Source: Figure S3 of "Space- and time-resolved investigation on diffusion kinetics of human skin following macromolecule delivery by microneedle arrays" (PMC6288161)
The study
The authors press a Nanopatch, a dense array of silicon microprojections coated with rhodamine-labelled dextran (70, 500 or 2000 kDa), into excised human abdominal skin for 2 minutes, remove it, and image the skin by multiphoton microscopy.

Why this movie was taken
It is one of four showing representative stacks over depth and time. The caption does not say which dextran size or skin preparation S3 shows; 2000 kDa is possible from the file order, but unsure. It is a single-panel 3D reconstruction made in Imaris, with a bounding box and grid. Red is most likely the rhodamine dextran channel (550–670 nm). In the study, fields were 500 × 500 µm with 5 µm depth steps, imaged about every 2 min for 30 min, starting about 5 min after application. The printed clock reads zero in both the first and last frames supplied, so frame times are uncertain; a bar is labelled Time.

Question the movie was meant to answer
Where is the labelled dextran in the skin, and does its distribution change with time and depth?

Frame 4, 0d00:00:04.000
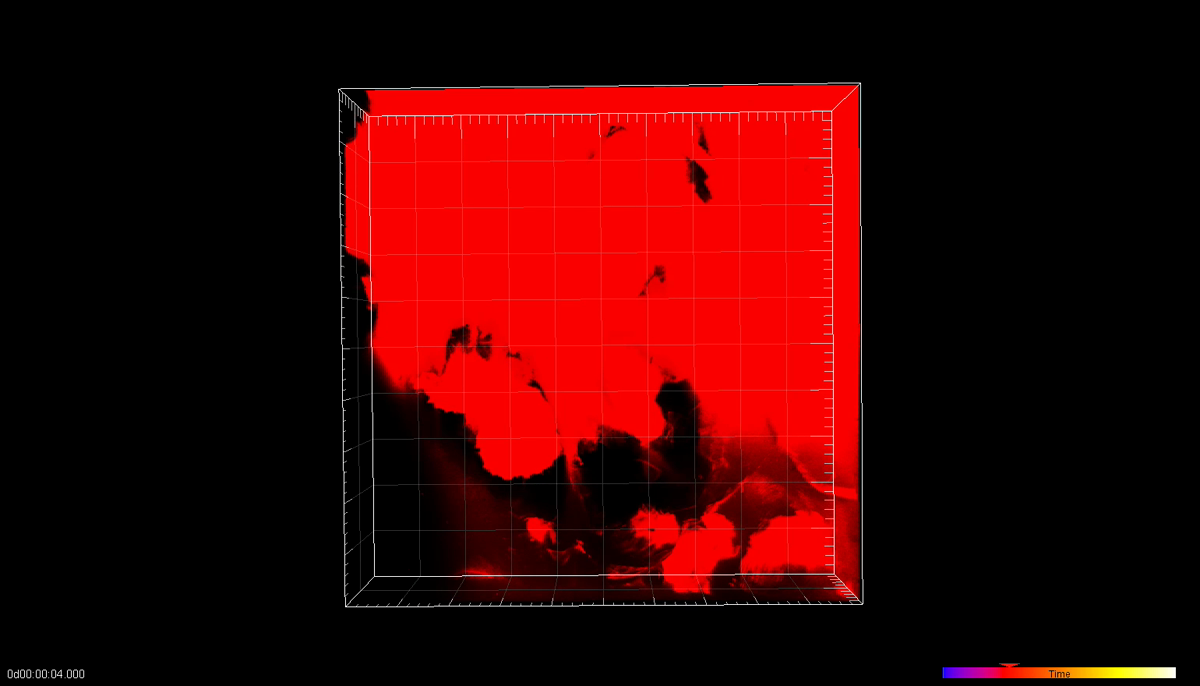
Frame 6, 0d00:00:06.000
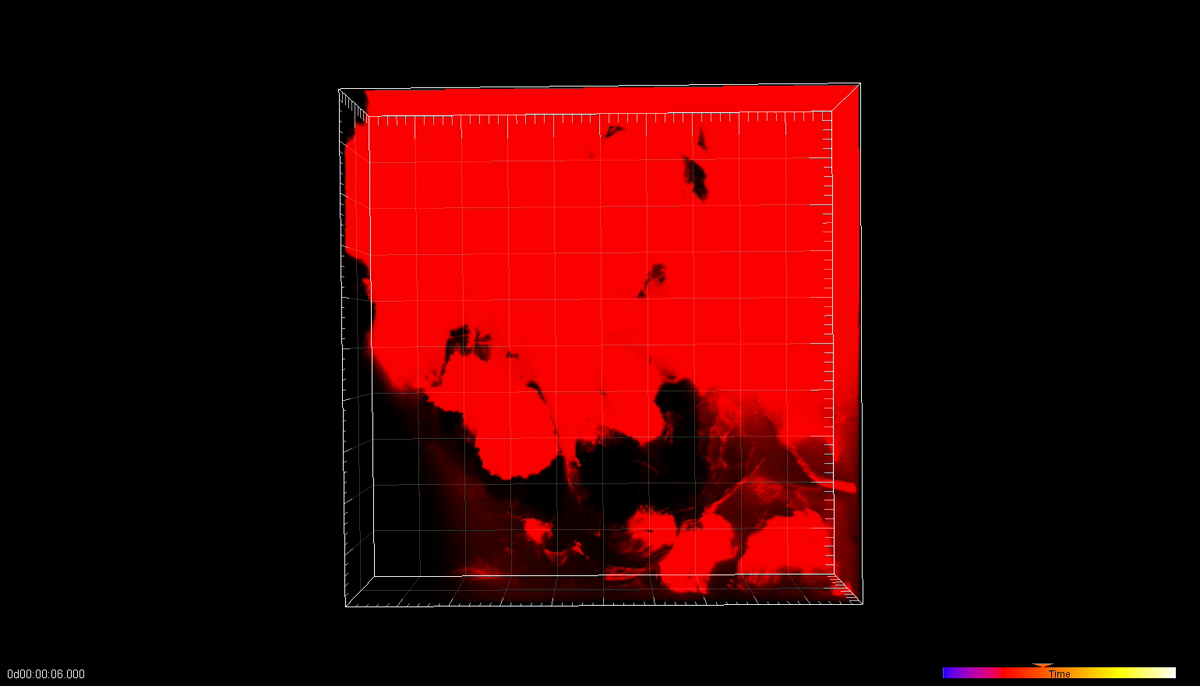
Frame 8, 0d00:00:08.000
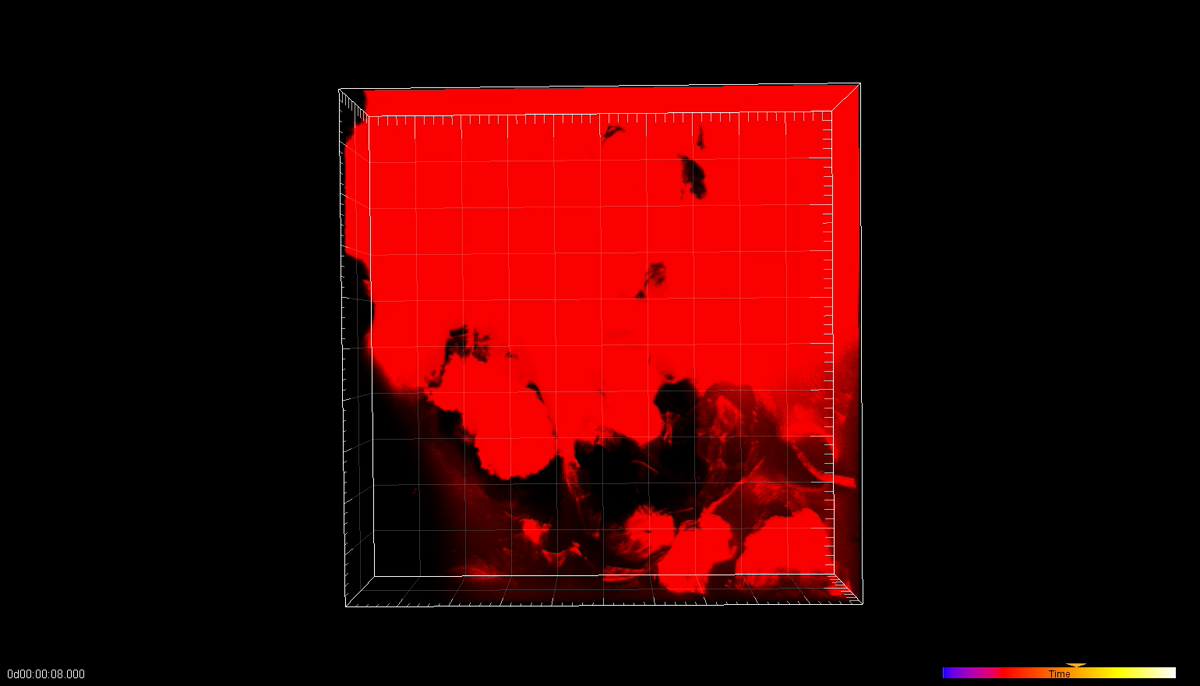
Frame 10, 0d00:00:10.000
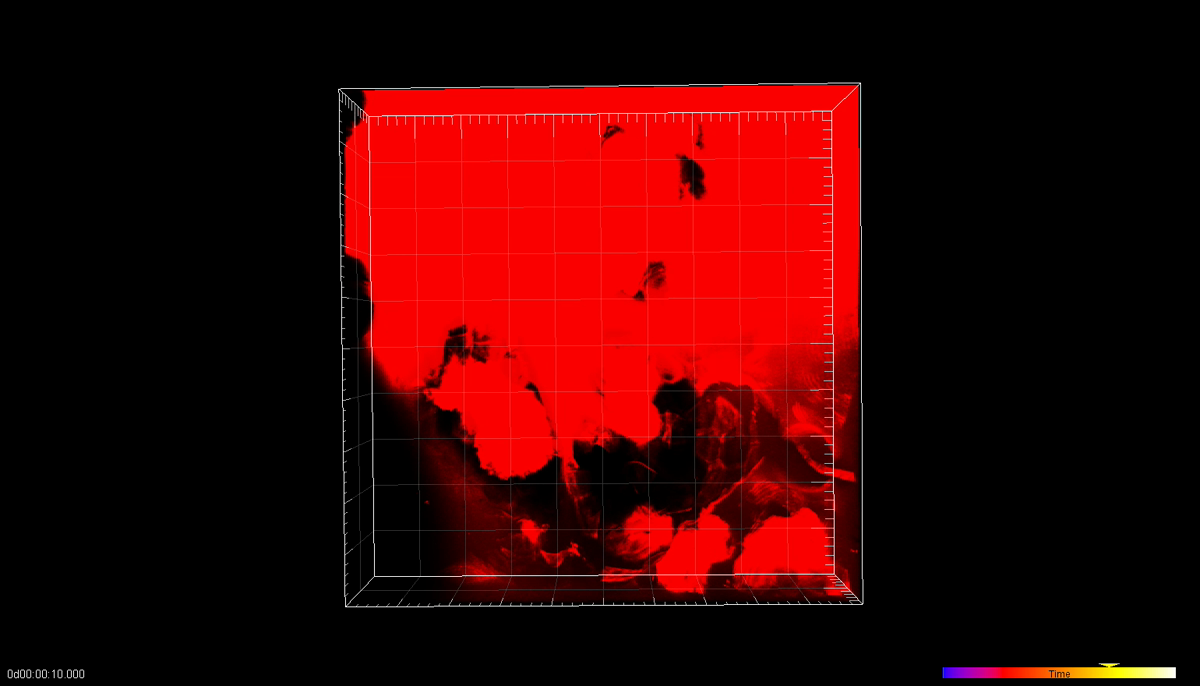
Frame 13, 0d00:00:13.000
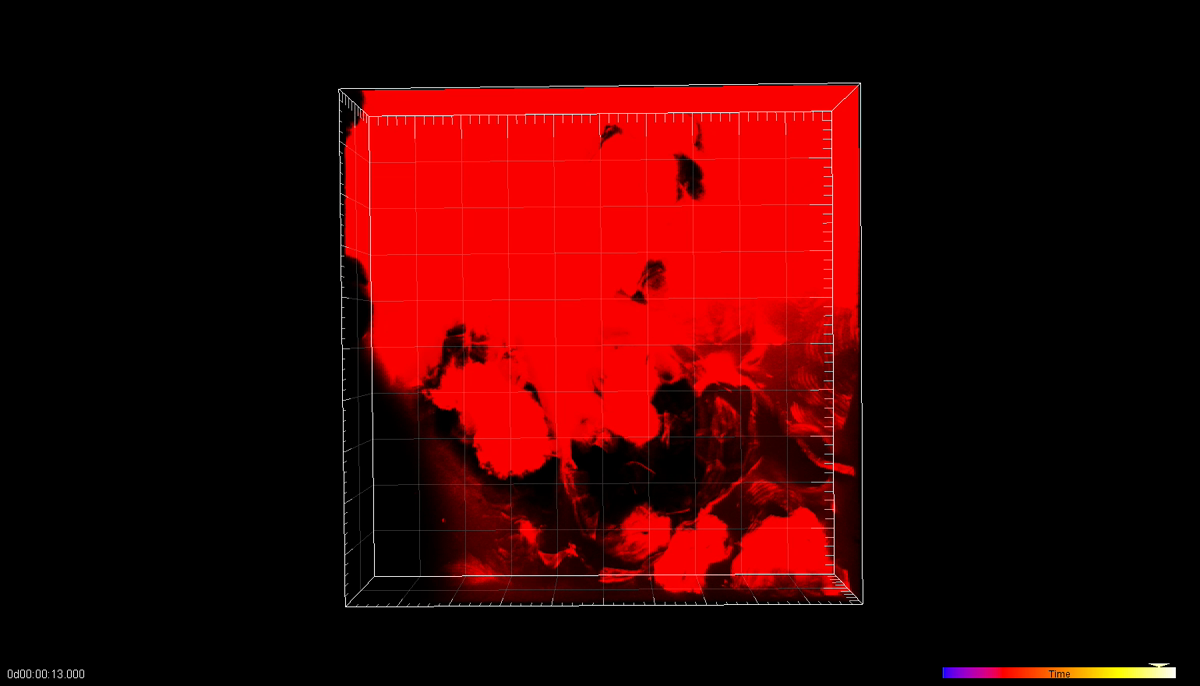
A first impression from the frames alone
Fine labelled lines emerge inside a gap that began dark, suggesting dextran arrives along edges rather than filling the gap. Seen: at the first time point this gap is almost black apart from a faint trace below the lobe. By the middle of the series a short thin curved line, tens of micrometres long, is visible in it, and the strand below the lobe becomes brighter and looped, while the surrounding gap stays dark. A bright haze did not visibly cover this part of the gap, so unmasking explains these lines less easily than the lower-right folds. Inference: dextran may creep along corneocyte edges, crease walls or wetted fissures, giving line-like transport. Alternatively, labelled edges may have moved into the imaged depth.

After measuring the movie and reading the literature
Glowing line is a moving skin edge
A thin dextran-bright line appears in a dark gap on the skin, but the same line shows in the skin's own glow at the same place and drifts with it, so it is most likely a tissue edge coming into view as surface haze clears; the lower part of a nearby loop is not settled.

What could not be tested comes first. Only rendered projections are available, so neither depth motion nor a registered red-to-green ratio can be measured. And the evidence is mixed across lines: of 16 red line segments in the gap region, 11 have a matching line in the autofluorescence channel at frame 14, 8 at frame 5 and only 1 at the first time point, about what chance gives. My conclusion is therefore limited to the one curved line and the strand's upper limb.

The first reader saw fine bright lines appear in a gap that began dark and asked whether dextran travels along edges. The lines are real: the curved one is distinct from frame 3, and the strand below the lobe brightens and loops.

But haze did cover the place. The right two thirds of the curved line's track lay under dextran haze at frames 1-2 (about 130-156 grey levels), falling to about 50 by frame 4 and under 15 by frame 6. The line is already traceable in this haze at frame 2.

Movie S4 is the same field in green: fine structure in the two movies lines up only at zero shift. Methods give green as 410-485 nm autofluorescence. The curved line is there, above every random site at frames 5 and 14, though weak at frames 2-3 and not found earlier. Bleed from red is too small to make it. Both images of the line slide left together by about 8 px, and nearby green tissue slides similarly. Meanwhile green tissue fills the dark gap, and the field's dark area more than halves. The best reading is a dextran-wetted tissue edge coming into view. What moves the tissue is untested.

Followed as it moves, the line shows no front running in from one end: all thirds are visible by frame 5, dip together at frame 6 and recover. That suggests depth sampling, which I infer rather than show.

Two things remain. After frame 5 the line's red contrast rises while green is roughly flat, and the lower loop brightens in red without a significant green match. Extra dextran may be reaching exposed edges; clearing haze, 5 µm steps and faint autofluorescence would also do it. I give transport or added loading 10%.

The source paper reports coating on the surface and in furrows, and its Figure 4 shows labelled creases and changing haze. It does not analyse these lines or drift. No independent repeat exists: the other three movies appear to be the same stack.

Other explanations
Line-like dextran transport, about 10%. For: red rises more than green after frame 5, the left third brightens last, and the lower loop has no significant green match. Against, for the curved line: it moves with tissue, all thirds are visible by frame 5, no front is seen, and the frame 6 dip is whole-line. The left end's late rise coincides with green tissue filling the gap beside it.

Haze clearance alone, about 6%. For: haze fell from about 150 to about 10 over two thirds. Against: the left third, out of dense haze from frame 3, still brightened.

Autofluorescence leaking into red, about 3%. Against: green tissue of equal brightness elsewhere is dark in red.

Rendering artefact, about 1%. Against: present for 12 frames and in a separately rendered green movie.

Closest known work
PMC6288161 (source, opened) is the nearest: it reports and pictures dextran in furrows and on the surface. It does not follow any line in time or discuss tissue motion. What is left as new is only a caution: an apparent arrival of dextran on one line coincides with tissue drift in the paper's own second channel.

PMC8677736 (opened in part): dye spreading laterally from microneedle sites in pig and rat skin; bulk spread in sections, no line-like path.

PMC4424999 and PMC11319811 (search hits only, not opened): localisation of dye or actives in stratum corneum; relevant to an edge route, not seen to test dextran after microneedles.

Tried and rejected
A fixed-position kymograph seemed to show left-to-right growth; rejected because the line drifts 8-9 px and the trace fit was poor (residual 7.8 px). Redone with a moving trace (residual 1.1 px). Phase correlation failed on the strand patch at frame 1-2 and locked on the static grid in the lower-right patch; neither was used. Matching the curved line in green at the first two time points found nothing above null. My earlier claim that the whole looped strand has green structure was tested and narrowed to its upper limb. The clock crop in a check missed the text; time matching rests on the clock visible in a check. No Figure 4 panel was matched to the movie, so depth and dextran size are unknown.

